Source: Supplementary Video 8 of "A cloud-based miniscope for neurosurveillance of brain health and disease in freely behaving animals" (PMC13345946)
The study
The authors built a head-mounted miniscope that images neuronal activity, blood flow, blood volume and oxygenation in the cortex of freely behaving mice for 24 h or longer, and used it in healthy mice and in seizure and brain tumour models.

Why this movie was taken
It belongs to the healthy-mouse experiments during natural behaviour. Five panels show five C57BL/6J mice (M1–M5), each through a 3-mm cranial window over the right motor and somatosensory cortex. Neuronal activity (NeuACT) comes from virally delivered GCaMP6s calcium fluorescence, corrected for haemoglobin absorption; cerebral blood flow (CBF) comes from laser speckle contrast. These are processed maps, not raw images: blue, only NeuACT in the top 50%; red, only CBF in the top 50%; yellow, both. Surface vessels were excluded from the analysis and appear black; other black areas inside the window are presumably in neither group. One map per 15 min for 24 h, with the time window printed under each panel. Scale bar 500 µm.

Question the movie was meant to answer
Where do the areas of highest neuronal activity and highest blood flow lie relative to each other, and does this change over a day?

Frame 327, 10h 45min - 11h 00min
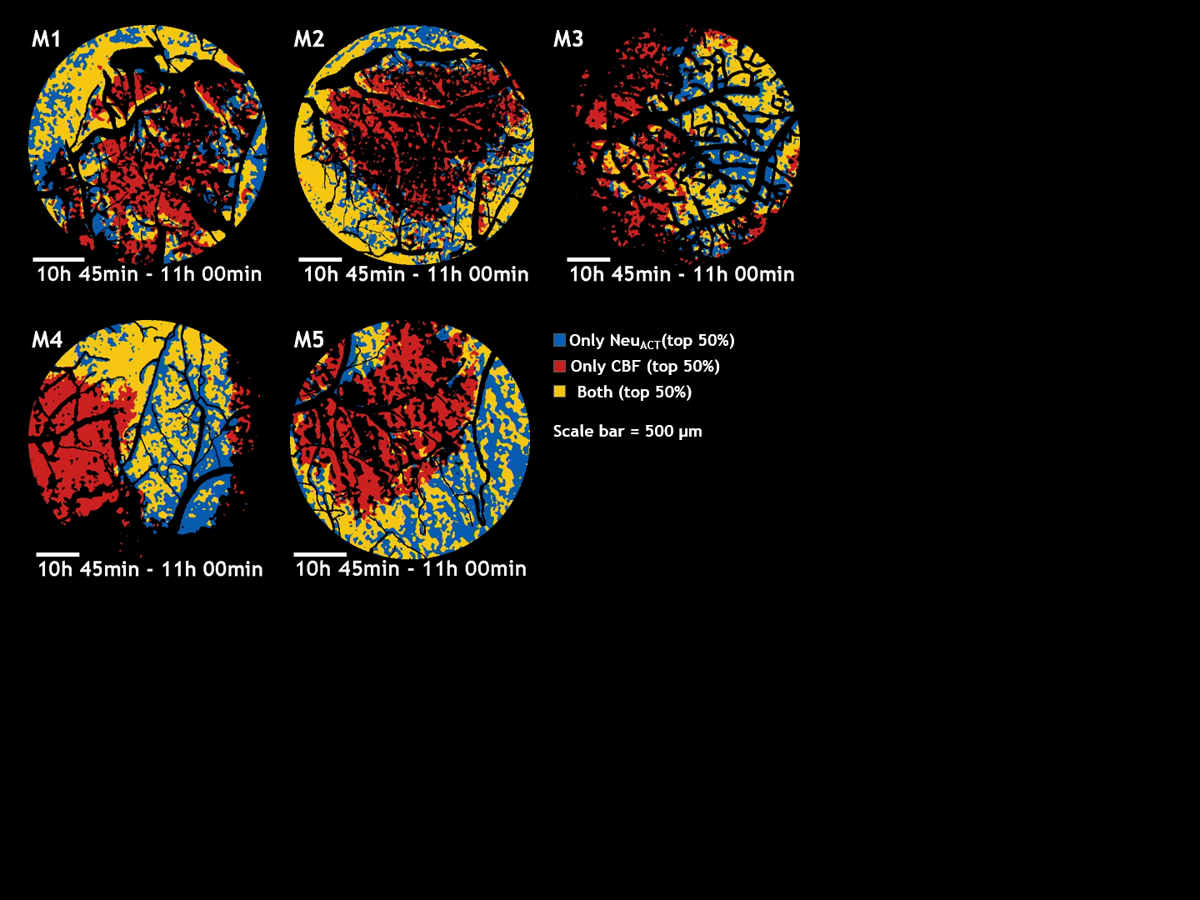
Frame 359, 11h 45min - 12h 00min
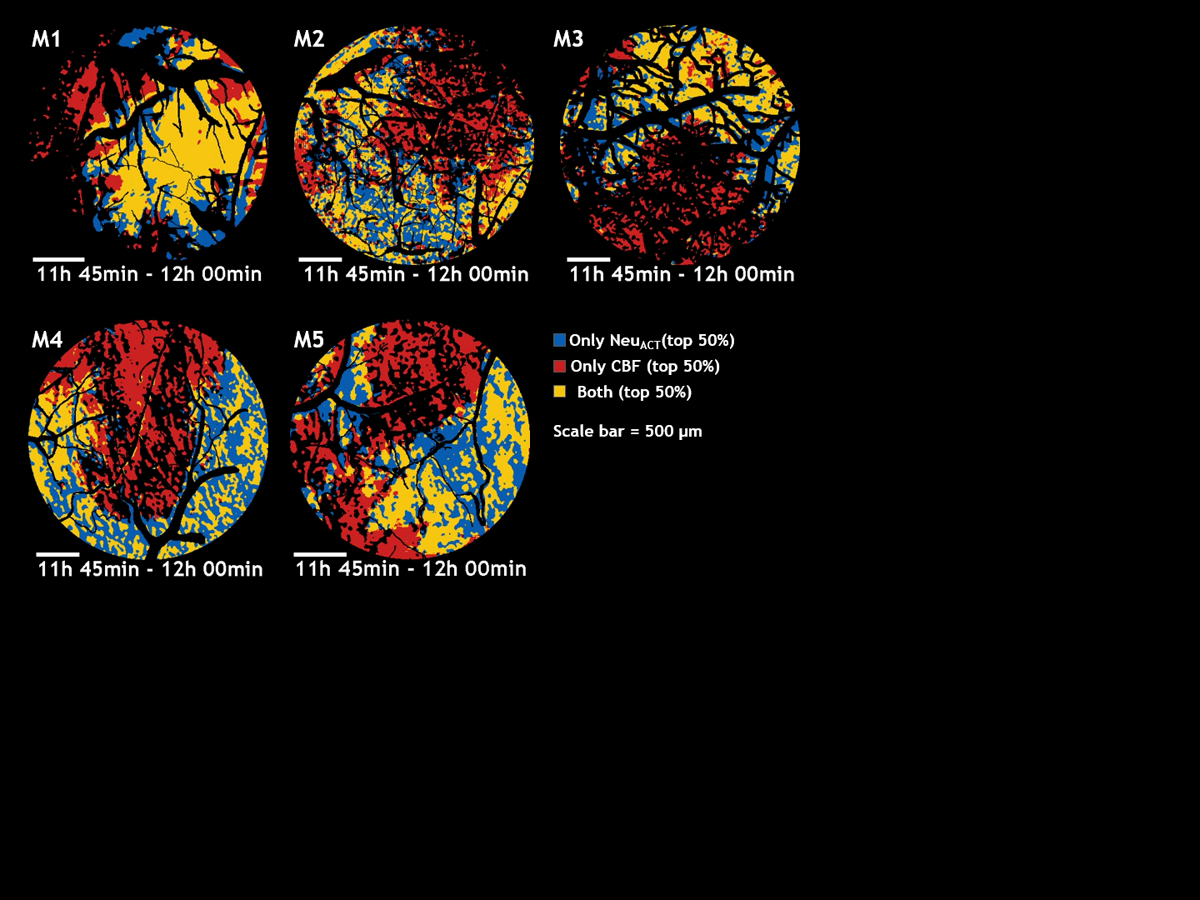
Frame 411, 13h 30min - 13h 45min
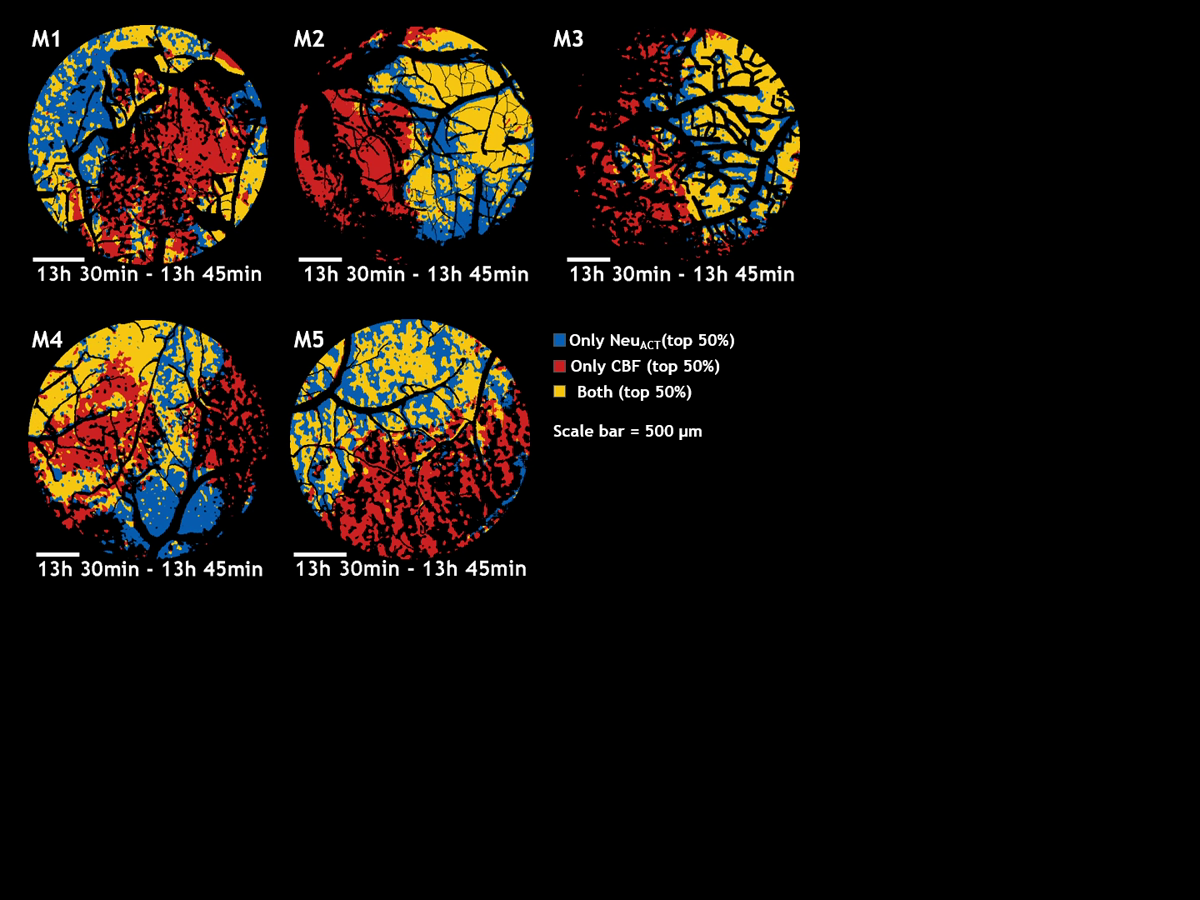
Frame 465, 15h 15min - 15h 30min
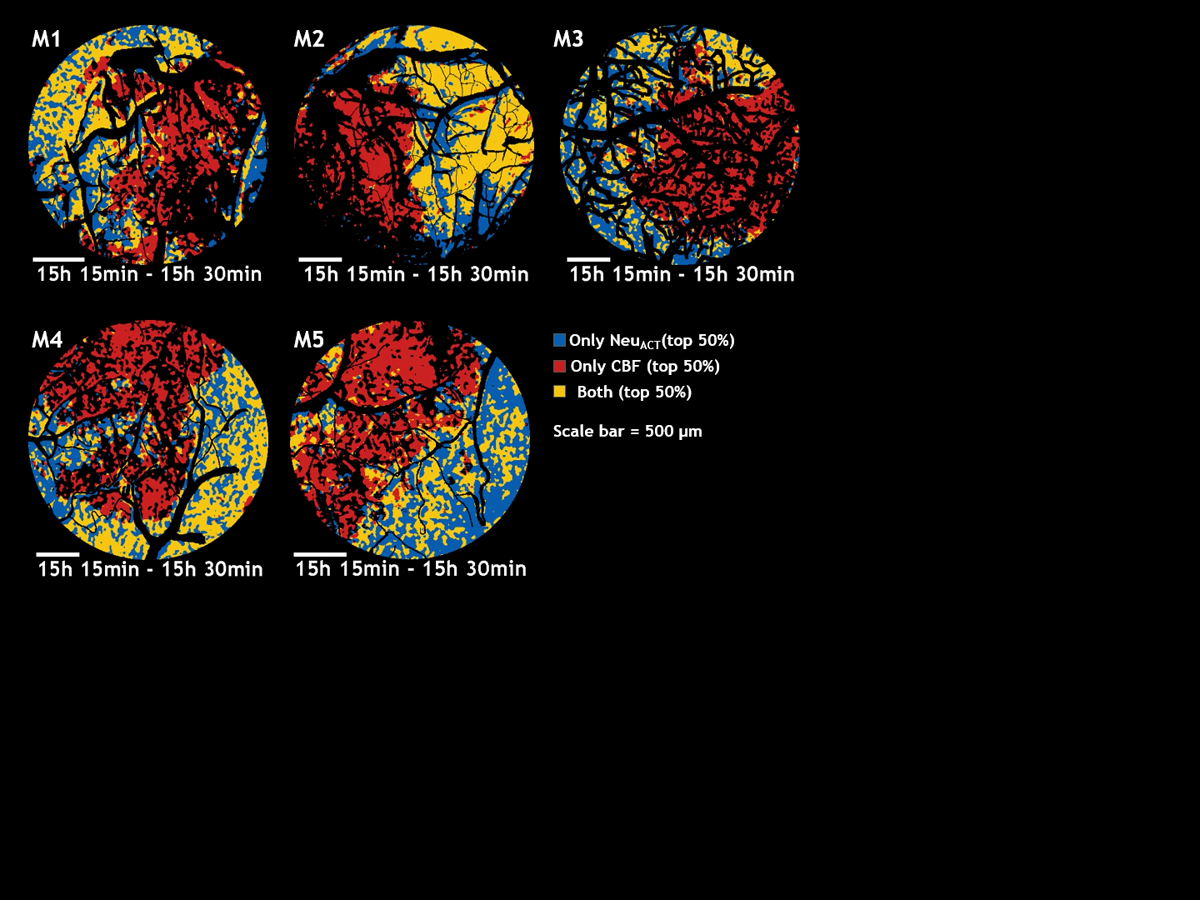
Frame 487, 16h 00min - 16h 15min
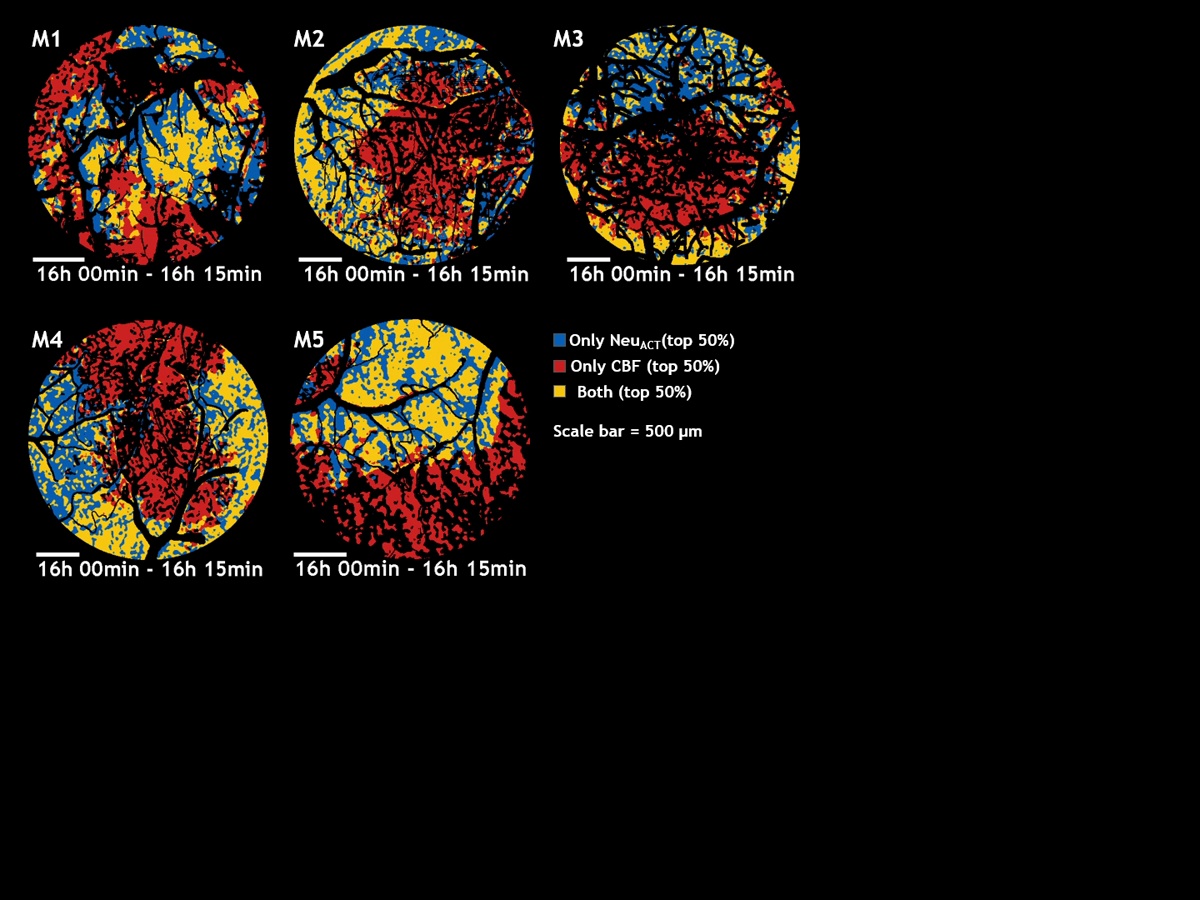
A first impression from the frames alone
Core, fine mixture and rim may be one map passing through a sign change. M1's flow-only centre (13h30) occupies nearly the place of its active core (11h45), and M3's flow-only lower centre (14h15) matches its earlier shared territory (03h45). In M1 the maps pass through a fine mixture between rim and core around 11h15, after 14h45 and before 19h00, although some switches are direct. If NeuACT is scored relative to a baseline, the expressing or responsive tissue would rank top when above baseline, scatter near it, and rank bottom when below it. The rim would then rank high only because it barely changes. This would turn three apparent network states into a single axis of core activity. M2 fits less well: its resting flow-only area is more central than its movement core.

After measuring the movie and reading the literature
Resting "rim" maps: scoring plus slow change
In one mouse that could be checked, the brain area that ranks most active during movement ranks lowest in many later rest periods mainly because its signal dips just below its own resting average, while the edge does not become truly active; but the maps are not one picture simply flipping sign.

Two limits come first. Unranked activity maps exist for only one of the five mice (M2), so the mechanism is untested in M1 and M3, which gave the reader's best examples. No independent recording was measured.

The inversion itself is real. When a mouse moves, a patch of cortex ranks in the top half for neuronal activity; in some other epochs the patch drops out and the margin ranks highest. M1 at 11h45 and 13h30 are opposed (r=-0.63), M3 at 03h45 and 14h15 more so (r=-0.83). Anti-core maps occur in five of five mice, 60 of 480 maps.

The scoring makes this possible. Each pixel is z-scored on its own mean during minimal movement over 24 h, and each map is then split at 50%. In M2, maps decoded from the dashboard match the movie (median agreement 0.80). Core and rim both rise with movement, the rim at about 0.38 of the core. In 57 core-on epochs the core is at z=1.74. In 23 rim-on epochs it is at -0.31 and the rim at -0.04. The rim does not win by becoming active on average, although it edges up (mean 0.03 z) at six of eight entries. 'Barely changes' is too strong.

One axis is not enough. A second component holds 20-29% of ranked-map variance in each mouse and follows clock time in three of five. Resting M2 epochs give rim maps in 0 of 12 cases before 8 h and 15 of 20 after 10h45. Yet a linear trend is not the whole cause: removing it leaves 21 of 24 rim maps.

The mixed state is the weakest part. In M2 both regions are near zero in mixed maps, but contrast is hardly lower than in rim maps (0.28 versus 0.34), and 10 of 16 mixed maps exceed the rim-map median in spatial SD. M5 keeps near-core contrast in 10 of 14 intermediate maps, and 44 of 73 sign switches across mice are direct.

The slow part has no established cause. Brighter tissue in M2 loses more signal at rest, but not beyond a rotation null, and the paper's bleaching check covers two 2-h starts.

Fig. 3g of the paper shows both kinds of map without comment; the text reports low overlap with blood flow. Whether near-zero, ranked z-scores lower that overlap was not tested. I opened no other paper, so the claim of novelty is provisional.

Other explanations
1. Strict single axis (the reader's form), about 15%. For: PC1 is the largest component in 5 of 5 mice; d tracks rank in M2 (r=0.79); 21 of 24 rim maps survive detrending. Against: PC2 20-29%; M3 has two cores (lower and right); 0 of 12 early resting M2 epochs give rim maps; 10 of 14 intermediate M5 maps keep near-core contrast.

2. Rim truly more active at rest, about 10%. For: rim rises at 6 of 8 entries. Against: mean rise 0.03 z; mean rim z -0.04 in 23 rim-on epochs.

3. GCaMP expression sets the core, about 10%. For: brightness versus active map r=0.37, none of 40 rotations as extreme. Against: modest; 0.20-0.25 with other placements, two of three of them within the rotation null; the brightest spot is not the movement-core peak; z-scoring should remove linear gain.

4. Slow part is bleaching or optical drift: about 45% for that part only. For: resting z falls more in the brightest 15% than the dimmest 30% (-1.34 versus -0.75 per 24 h); raw resting fluorescence falls 5.6% in core, 2.4% in rim (weak registration). Against: brightness-drift r=-0.45 is not beyond the rotation null (0.20); raw FL/GR drift correlates with z drift at only 0.38; green reflectance also changes, -2.3% core, -4.6% rim. Sleep, circadian or haemoglobin effects are not excluded.

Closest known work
The only paper I opened is the source, PMC13345946: same data and scoring, inversion visible in Fig. 3g but not analysed. No other paper was opened, so novelty rests on titles and abstracts only.
Leads from abstracts: PMC4923135 (not opened) notes that removing the global fMRI signal may introduce spurious negative correlations. Same kind: removing a common level can create opposition. Different: regression in fMRI, not per-frame ranking of calcium z-scores.
PMC5883328 (not opened): arousal effects differ in sign across mouse cortical areas; a real regional alternative.
PMC7556878 (not opened): locomotion raises cortical calcium and arterial dilation; supports a movement signal.
What is left as new: the demonstration in one mouse that ranked, rest-referenced maps invert without the rim becoming active on average, and that late rest differs from early rest.

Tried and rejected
Held or duplicated maps: rejected. First dashboard decoding had the wrong crop and colour-bar range; replaced by a check, no number kept from the earlier ones. First raw-to-movie registration was weak (r=0.31); its brightness-drift correlation of -0.67 became -0.36 to -0.65 with other placements and -0.45 with the good registration, not beyond a rotation null. Bleaching is therefore not claimed. One slow trend shared by all mice: rejected, absent in M3 and M4. Seizure-day dashboard: opened, not analysed.

